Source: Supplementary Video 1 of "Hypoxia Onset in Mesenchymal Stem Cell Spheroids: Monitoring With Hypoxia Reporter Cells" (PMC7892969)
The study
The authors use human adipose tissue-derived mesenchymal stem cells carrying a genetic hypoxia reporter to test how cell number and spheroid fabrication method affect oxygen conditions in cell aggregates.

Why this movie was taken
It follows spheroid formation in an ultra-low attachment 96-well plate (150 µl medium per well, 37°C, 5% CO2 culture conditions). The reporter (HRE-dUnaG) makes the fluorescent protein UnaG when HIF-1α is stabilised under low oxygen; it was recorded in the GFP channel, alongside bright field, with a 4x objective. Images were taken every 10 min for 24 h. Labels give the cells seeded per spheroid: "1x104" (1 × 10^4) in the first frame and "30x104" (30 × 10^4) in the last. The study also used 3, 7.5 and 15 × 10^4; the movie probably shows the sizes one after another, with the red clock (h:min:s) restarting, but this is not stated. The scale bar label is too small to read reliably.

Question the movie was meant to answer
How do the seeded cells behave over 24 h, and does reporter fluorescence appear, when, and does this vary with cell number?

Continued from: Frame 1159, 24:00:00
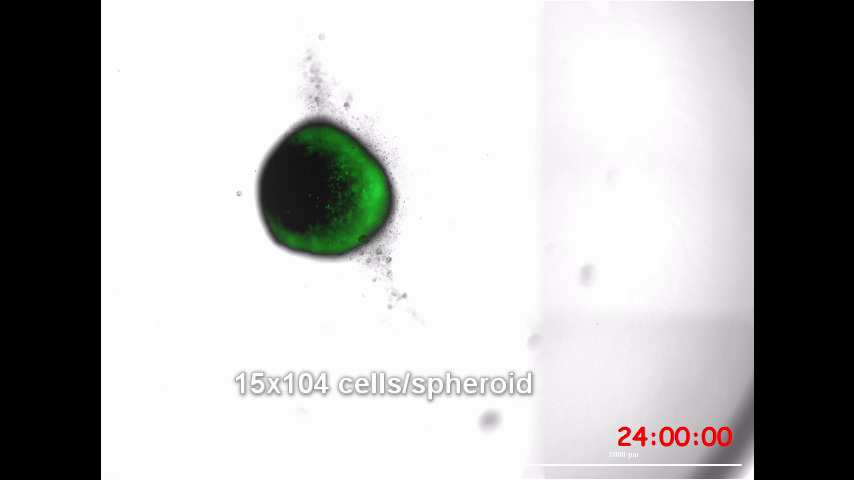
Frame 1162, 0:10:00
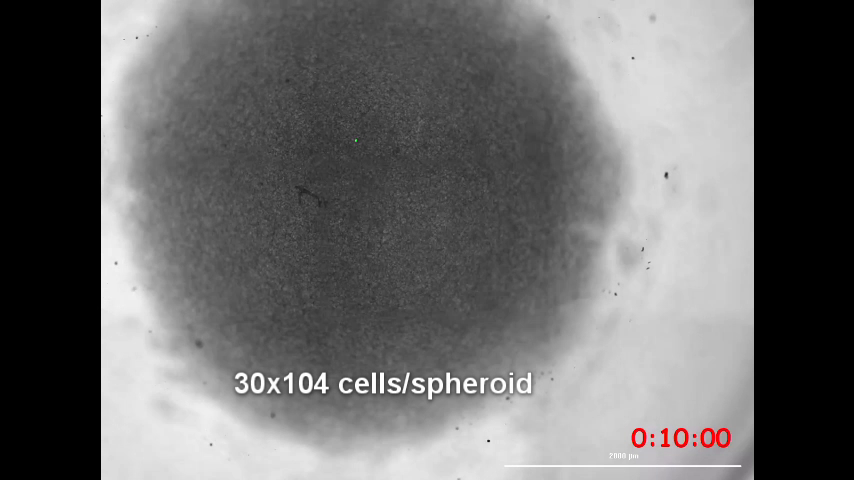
The system has restarted with 30 × 10^4 newly settled cells, so the spheroid and its UnaG pattern have not dispersed. The cells form a continuous disc about 4.2 mm wide, its top cut off by the view, against 3.6 mm at 15 × 10^4. Doubling cell number again adds only about 1.4-fold area, so stacking has probably increased to four to seven rounded cells. The darker, gap-free grain fits this, while the blurred rim probably lies higher on the curved bottom. One image cannot show whether contraction has begun.

Using typical respiration rates, these cells could consume oxygen faster than it diffuses through the still medium, perhaps twofold. Low oxygen may therefore precede compaction, making this the strongest test of whether UnaG onset stays near 7 hours.

One cell-sized fluorescent point is present already, too early for newly induced UnaG; it may be a cell carrying earlier-made UnaG, or autofluorescent debris.

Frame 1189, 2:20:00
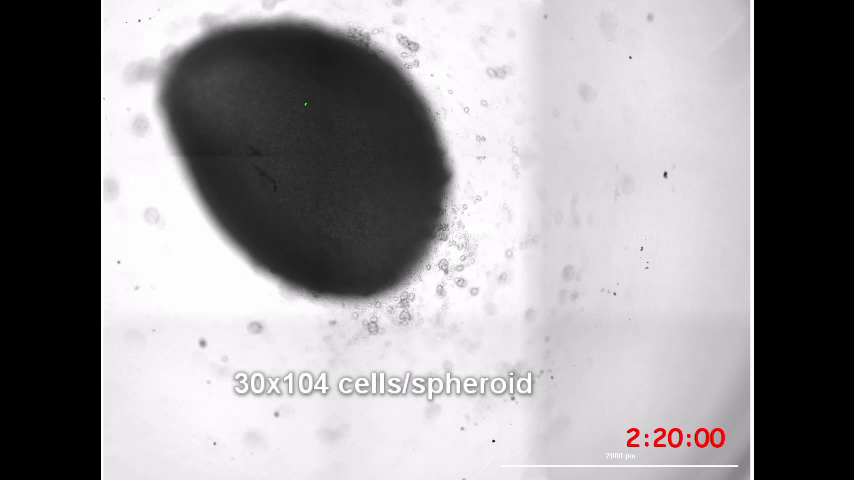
The 30 × 10^4 cells are contracting into one thick, egg-shaped tissue, fast at first and then more slowly. The disc shrank from about 4.2 to 3.1 mm by 0:50 and stayed fairly round. It is now roughly 2.6 by 2 mm, under a third of its starting area. It has darkened throughout, so cells are probably heaping up as the rim retreats. Marks in the middle approached each other by only about 15% at most, so the edge again leads. But opaque twin flanks and a spindle never formed; a thicker sheet probably resists rolling.

The far rim withdrew about 1.5 mm and the near one only 0.3 mm, while debris on the well stayed put, so stronger adhesion or sliding down the curved bottom probably biases closure. Poorly bonded cells and clumps remain along the retreating side.

The single fluorescent point travels with the tissue, so it is carried within or on it. UnaG shows no induction yet, even if oxygen is already low; its upward jump at 2:20 and the split mark are a joining fault.

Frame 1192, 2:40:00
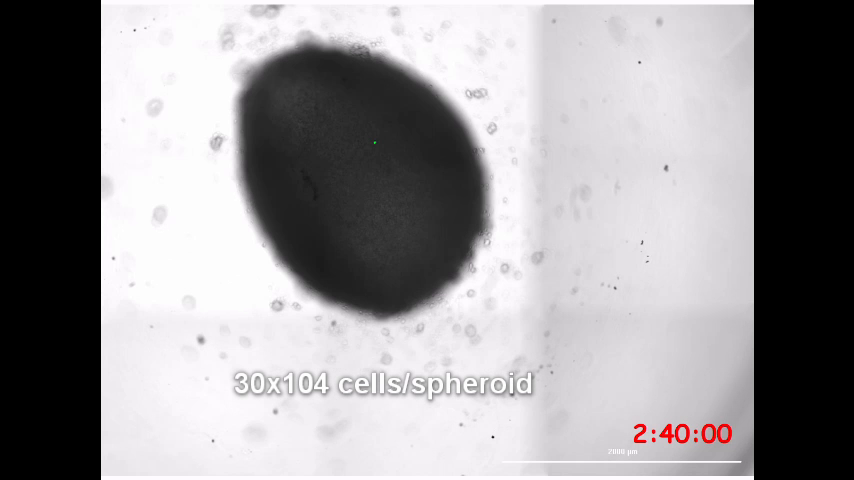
The 30 × 10^4 tissue has been carried across the well and turned as one cohesive body, while contracting only a little more. In 20 minutes its centre moves about 0.5 mm, and its long axis and the embedded dark mark swing the same way by roughly 20°, while debris fixed to the well stays put. That is far too fast for crawling mesenchymal cells. Many loose cells and clumps are also rearranged, so a medium current or plate disturbance probably moved them all. The aggregate holds its egg shape, showing that its cell contacts already bear load.

Such free movement, back toward the side from which the far rim retreated, weakens my suggestion that stronger adhesion anchored the near side.

Allowing for the earlier joining fault, the body shrinks slightly, to about 2.4 by 1.9 mm, consistent with slow compaction, though turning or tilting could contribute. The fluorescent point travels with the tissue, and no new UnaG appears; at this stage that cannot rule out low oxygen.

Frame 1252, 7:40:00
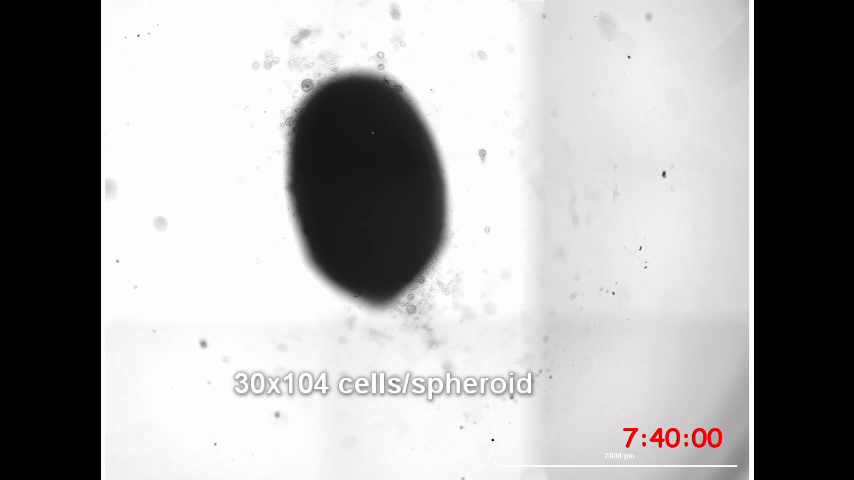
The 30 × 10^4 tissue has folded shut along its length, becoming a dense, elongated body. It narrows from roughly 1.9 to 1.3 mm but shortens only from about 2.4 to 2.0 mm, so contraction is strongest across the long axis. By 4:20 one dark flank has covered the embedded mark and reduced the thinner centre to a slanted strip, which closes by 5:10. Inward rolling or heaping probably thickened the tissue, so my claim that a thicker sheet resists rolling now looks wrong; its flanks simply closed later. Loose cells or debris remain at both ends, perhaps where the closing edges met.

After closure, narrowing slows. The fluorescent point shifts toward one flank and back, then dims by 7:40; the body may have rocked, moving it deeper or out of focus, or its signal may be fading.

No UnaG ring is visible yet, although the 3, 7.5 and 15 × 10^4 aggregates all showed one or its first arcs by this time. The largest cell number has therefore not advanced reporter onset and is already late. That does not show when oxygen fell: the cells may be unable to make UnaG, or the reporting cells may lie on a face hidden by opaque tissue.

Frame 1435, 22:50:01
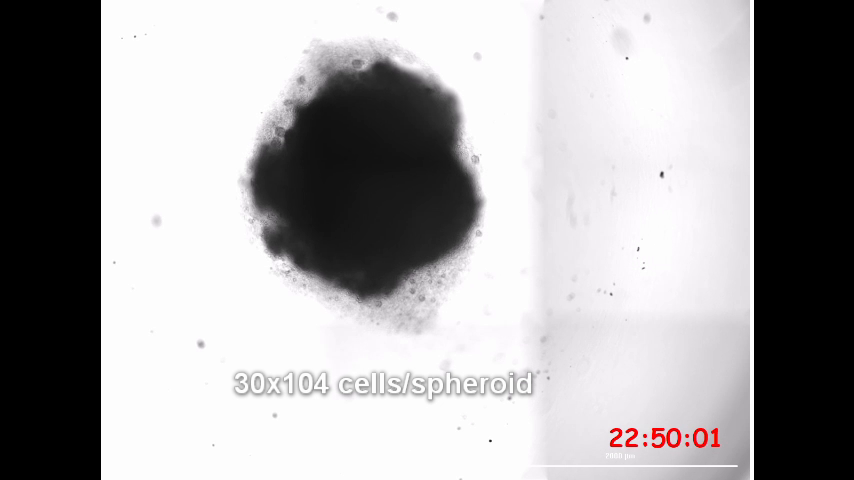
The 30 × 10^4 aggregate first rounds up, then loses its integrity, probably because its cells have exhausted their supplies. Tension remains effective at first: the 2.0 by 1.3 mm body becomes a smooth spheroid about 1.6 mm wide by 15:10. Around 16:00 its margin bulges, turns lobed and starts shedding; afterward it loosens steadily, its projected area growing from about 2.0 to 2.9 mm², surrounded by a widening halo of grainy cells or debris. Failing adhesion and actomyosin tension would let tissue sag and come apart. Oxygen and glucose depletion with acidification probably drove this; cell death is likely, but no viability marker shows it.

UnaG shows only as a faint patch along one flank. It appears abruptly by 9:10, as the body changes outline and the single fluorescent point disappears, and fades by about 10:40. The aggregate therefore probably turned, bringing into view cells that had already switched on UnaG on a hidden side. Hypoxia signalling did occur in this tissue, but no ring follows. HIF-1α may be stabilised while starved cells cannot synthesise UnaG, or the reporting cells may have turned out of view. Reporter silence here therefore probably does not mean ample oxygen, unlike at 1 × 10^4, and a starvation reading of the UnaG-poor regions at 7.5 and 15 × 10^4 gains some support.

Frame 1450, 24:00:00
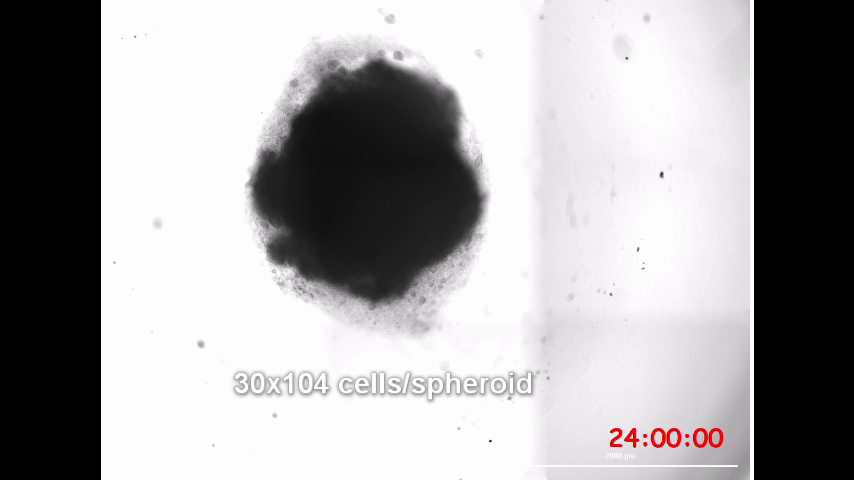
The 30 × 10^4 aggregate stays in its failed state to the end: its cells neither pull back into a smooth spheroid nor come apart much further. The lobed body remains about 2.0 by 2.1 mm and the halo hardly grows, so the loosening has slowed, perhaps because few cells can still generate tension while trapped matrix holds the mass together.

Small movements continue at the surface. One rounded object drifts roughly 0.2 mm along the margin, and another emerges beside the body by 23:40. These are wider than single cells, so they are probably loose clumps or swollen debris, and their speed suggests passive sliding rather than crawling.

UnaG remains absent, although opaque tissue could hide a weak signal or one on the far side. Across this movie, reporter output therefore does not rise steadily with cell number: it is nearly silent at 1 × 10^4, strong from 3 to 15 × 10^4, and fails at 30 × 10^4, probably from exhaustion rather than ample oxygen. Viability and direct oxygen measurements would be needed to test that.

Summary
Adipose-derived stem cells, denied a surface to grip, bind and pull on one another, while packing and respiration lower their oxygen. HIF-1α then persists and drives UnaG. At every cell number, the round cells of the first minutes draw together within hours. The 1 × 10^4 layer fragments, forms a bean by 14:30, captures its satellites and shows only one faint, cell-sized point of signal. Sheets of 3 to 15 × 10^4 cells retreat from their rims, close or nearly close by about 6 h and round up. Their UnaG first appears between about 6:40 and 7:20, forms a ring by about 8:20 and is strong by 16 h beneath a reporter-dark rim, where oxygen probably enters. The 3 × 10^4 centre fills by about 20 h; larger spheroids keep UnaG-poor regions. The 30 × 10^4 tissue closes by 5:10 and rounds by 15:10, then starts shedding around 16:00 and ends lobed within a halo, probably because exhausted cells lose tension and adhesion.

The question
The movie answers this partly. The cells condense in hours at every number, but only 3, 7.5 and 15 × 10^4 develop strong, lasting UnaG (3 × 10^4 at 15:50; 7.5 × 10^4 at 24:00), first seen at about 7 h. The 1 × 10^4 aggregate is nearly silent, and 30 × 10^4 shows only a faint patch from 9:10 to about 10:40, when it turns, and none at 24:00. Reporter output therefore varies with cell number, but not steadily. Why is less clear: silence probably means enough oxygen at 1 × 10^4 but failing or hidden cells at 30 × 10^4. In the study's companion movie of another fabrication format, 30 × 10^4 cells do light up widely, so cell number alone does not silence the reporter. One aggregate per number, clipped brightness, opaque tissue and no oxygen or viability measurement limit the conclusion.

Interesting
UnaG appears within about 40 minutes of the same time despite a fivefold range of cell number (3 to 15 × 10^4), soon after each sheet closes or nearly closes. Reporter synthesis or sheet closure may set onset more than total oxygen demand. Synthesis alone is doubtful: in the companion movie displayed signal begins about 11, 6.6 and 2.6 h into the recordings at 7.5, 15 and 30 × 10^4, although seeding times and display thresholds there are unknown. I am confident of the shared timing and unsure of its cause; move thin monolayers abruptly to low oxygen, time UnaG, and compare with oxygen probes inside spheroids.

UnaG-poor regions at 7.5 and 15 × 10^4 are off-centre and jump within about ten minutes when the spheroid apparently tips; the patch at 30 × 10^4 appears in the same way. One view from below can therefore miss reporting cells. The dark regions may mark cells too starved to make UnaG, although light blocking, limited bilirubin or better oxygenation remain possible. Confidence is good for the asymmetry and low for the cause; section and stain for pimonidazole, HIF-1α and death, and add glucose or bilirubin.

Sheets close from their edges while central marks barely converge, at 7.5 and 15 × 10^4 between opaque flanks. This suggests curling driven by uneven myosin tension, with moderate confidence in the curling and low in the cause. Side-view imaging with labelled cells and blebbistatin would test it.

